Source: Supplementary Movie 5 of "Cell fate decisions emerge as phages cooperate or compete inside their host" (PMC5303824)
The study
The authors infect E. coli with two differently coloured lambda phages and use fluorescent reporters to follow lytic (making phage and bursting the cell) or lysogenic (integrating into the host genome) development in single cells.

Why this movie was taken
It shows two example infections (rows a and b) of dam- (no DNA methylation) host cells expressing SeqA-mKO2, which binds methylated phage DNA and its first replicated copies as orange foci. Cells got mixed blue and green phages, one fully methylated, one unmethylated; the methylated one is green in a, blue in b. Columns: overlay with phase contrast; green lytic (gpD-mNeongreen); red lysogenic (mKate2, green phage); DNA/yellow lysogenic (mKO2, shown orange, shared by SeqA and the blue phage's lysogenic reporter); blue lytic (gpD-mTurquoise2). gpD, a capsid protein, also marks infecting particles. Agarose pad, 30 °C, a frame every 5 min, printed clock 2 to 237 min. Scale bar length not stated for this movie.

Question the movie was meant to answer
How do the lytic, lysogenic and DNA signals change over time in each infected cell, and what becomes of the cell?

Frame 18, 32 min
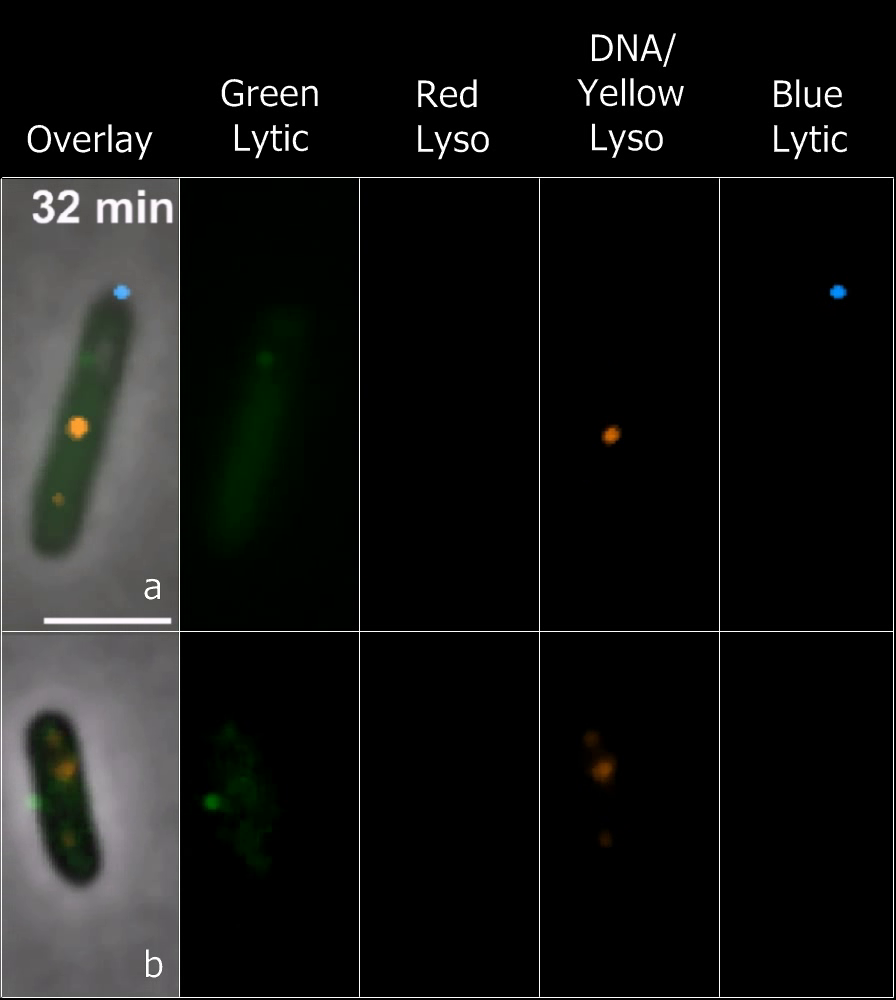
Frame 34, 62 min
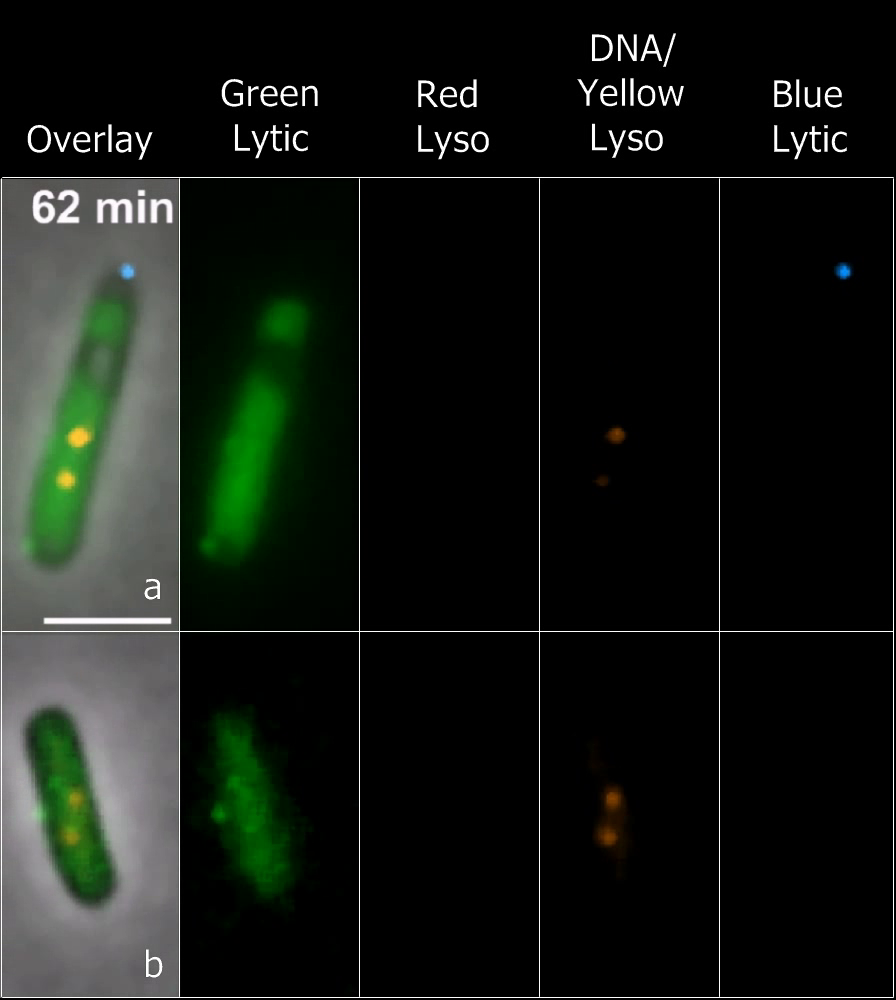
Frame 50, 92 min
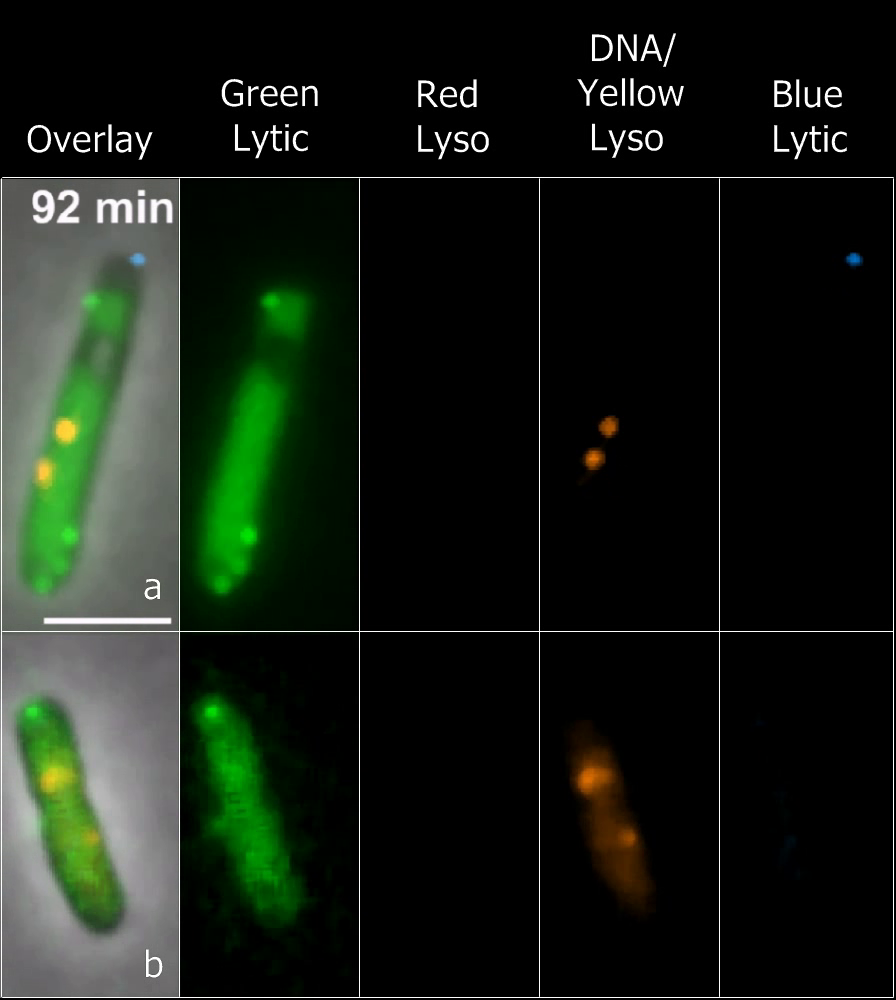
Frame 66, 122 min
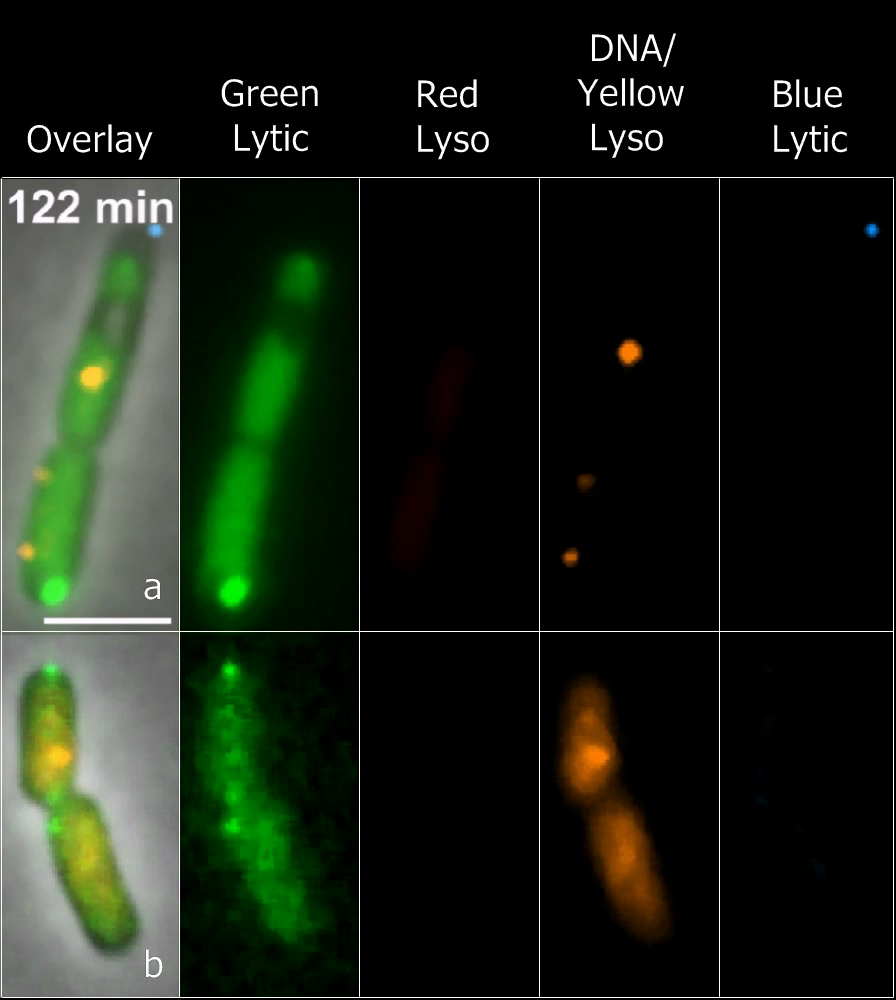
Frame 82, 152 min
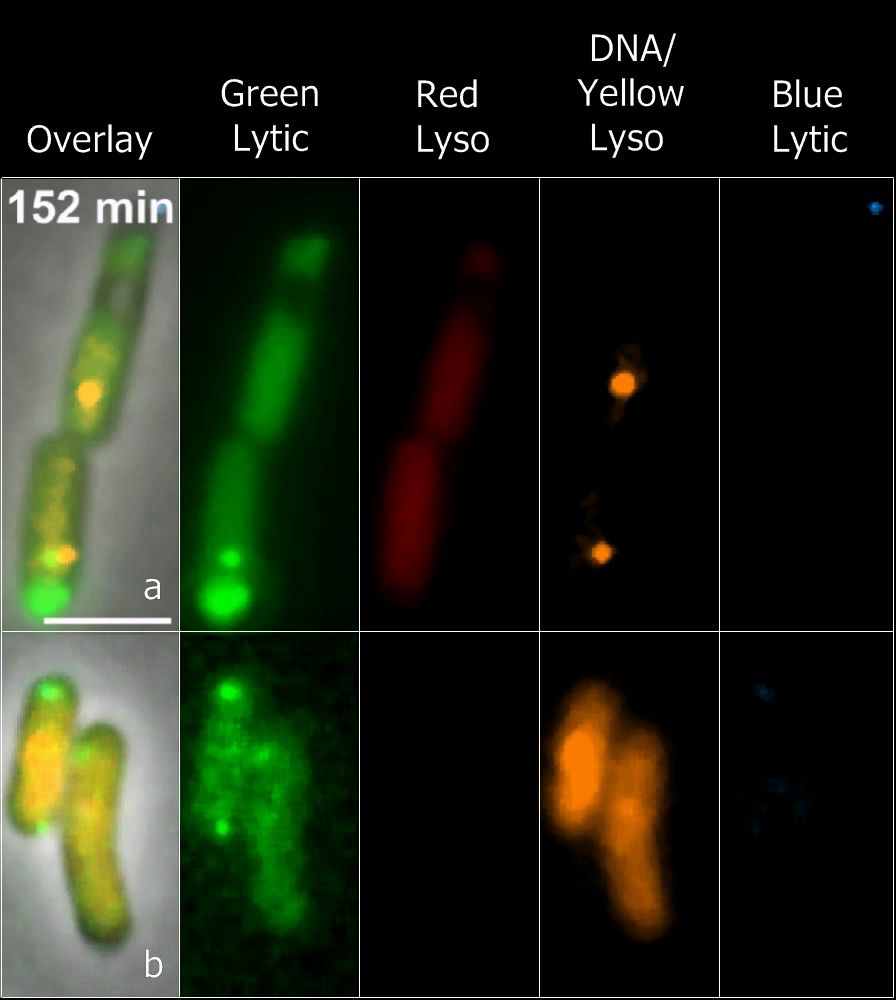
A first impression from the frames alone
A phage that has run its late genes for over an hour turns on its lysogenic reporter, and the host survives. Frames: diffuse gpD rises from about 22 min, forms bright foci from 72 min and stops rising near 97 min. mKate2 appears at 117 min and climbs while the cell divides instead of bursting. Knowledge: Q-dependent late transcription is usually read as commitment to lysis, and the lysis genes share the late operon with gpD. Inference: late expression was reversed before lysis proteins reached threshold, or different genome copies of one phage type made different choices. gpD appearance may therefore be a poor marker of irreversible commitment.

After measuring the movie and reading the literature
Infected cell makes capsid protein, then survives
One bacterium infected by phage lambda made virus shell protein for over an hour, then stopped accumulating it, switched on the reporter for dormant virus and divided instead of bursting, an outcome the source paper itself reports as rare.

The mechanism cannot be tested here: the movie has no CI, Q, holin, prophage or immunity measurement. What can be tested is the sequence of signals, and in 1 of 1 cells of this kind it is real.

In cell a the capsid reporter rises from about 22 min, forms bright polar foci from 72 min and stops accumulating at about 97-107 min. The lysogenic reporter is absent at 107 min, a trace at 112 and clear at 117; extrapolation gives about 111 min. Since mKate2 must mature, cI transcription began earlier. The cell constricts, divides, and both lines are constricting again at the end without bursting. Duplicate frames do not change the order.

After the plateau total green is roughly held. In the lower daughter the axial core falls from 163 to 57, more than a 1.65-fold length increase would give, while the pole gains signal. Redistribution, clipping and bleaching cannot be separated.

Survival is the exception. All 11 gpD-making cells displayed in Movies 2, 3 and 4 lyse, including three that also express lysogenic reporters. Those are chosen examples; the authors' count is 5 survivors in 1,371 cells.

The best account, about 75%, is mixed voting with CI shutting off late genes before lysis proteins reached threshold. Three measurements weaken it. Green keeps accumulating in the other survivor, cell b, beyond what rising background explains, so shutdown is clear in only 1 of 2 survivors. Lysogenic expression does not rescue the three Movie 4 cells. And diffuse orange rises in both daughters of cell a, so CI may have come from the blue phage. SeqA-mKO2 shares that channel and is diffuse in the controls, so this is open. A same-phage reversal is therefore not established. A host or phage defect remains possible, because survival was reported only in the dam- reporter host.

The finding is in the source paper. The text says lytic development 'gave way to strong lysogenic expression followed by cell division', citing this movie, and Fig. 6d draws this same cell. Fig. 7 offers insurance as its function. Figs 5 and Supplementary 8 show the reporter and lytic cases. The nearest separate paper shows integration in cells that still lyse. What is left is unequal inheritance of polar capsid bodies and the orange rise, in one cell. The claim that gpD is a poor marker of commitment holds at most for rare cells of this host.

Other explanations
1. CI from the blue phage (about 30%, included in the 75% above). For: diffuse orange rises in both daughters while green is flat, so it is not green crosstalk alone. Against: appears after red; SeqA-mKO2 shares the channel and gives diffuse orange at 0-45 min in Supplementary Fig. 8a; blue injection not shown.
2. Late-gene, lysis or replication defect in the dam- host or phage, without CI as cause (about 20%). For: survival seen only in the dam- reporter host, authors mention mutation. Against: 5 of 5 dam- lytic examples in Movie 3 lyse; orange DNA foci multiply in cell a.
3. Crosstalk, carried-in gpD, display scaling or splicing makes the sequence (about 5% together). Against: 5% yellow-to-red crosstalk only and red comes before diffuse orange; green rises 14-fold from 22 to 97 min; duplicate frames leave the order unchanged.

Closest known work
Nearest: PMC5303824, the source (passages and figures opened): same cell, same order, same interpretation; nothing of the main finding is left as new.
PMC5300877 (passages opened): lyso-lysis, phage DNA integration in cells that still lyse. Same: both pathways in one cell. Differs: the cell bursts.
PMC7393140 (passages opened): conflicting lytic and lysogenic transcripts at different places in a cell. Differs: no survival after gpD in the passages read.
PMC8546580 (passages opened): P1 reporter where C1 is made before either fate; no reversal in passages read.
PMC4126663 (abstract only): model of multiple infecting phages.

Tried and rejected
Watershed split of daughters failed after 147 min; replaced by hand-set lines, so areas and lengths are approximate: halo-based area gave only about 10% growth where length gave 65%. I dropped my earlier claims that the lower daughter grew faster and that dilution alone explains its thinning. Generalising the green plateau to cell b failed. Crosstalk, gain and duplicates rejected as causes of the order. Positive control: panel sums detect gpD rise and loss of lysogenic signal at lysis in Movies 3 and 4. gpD levels cannot be compared between movies because contrast scaling differs. Searches found no closer paper.

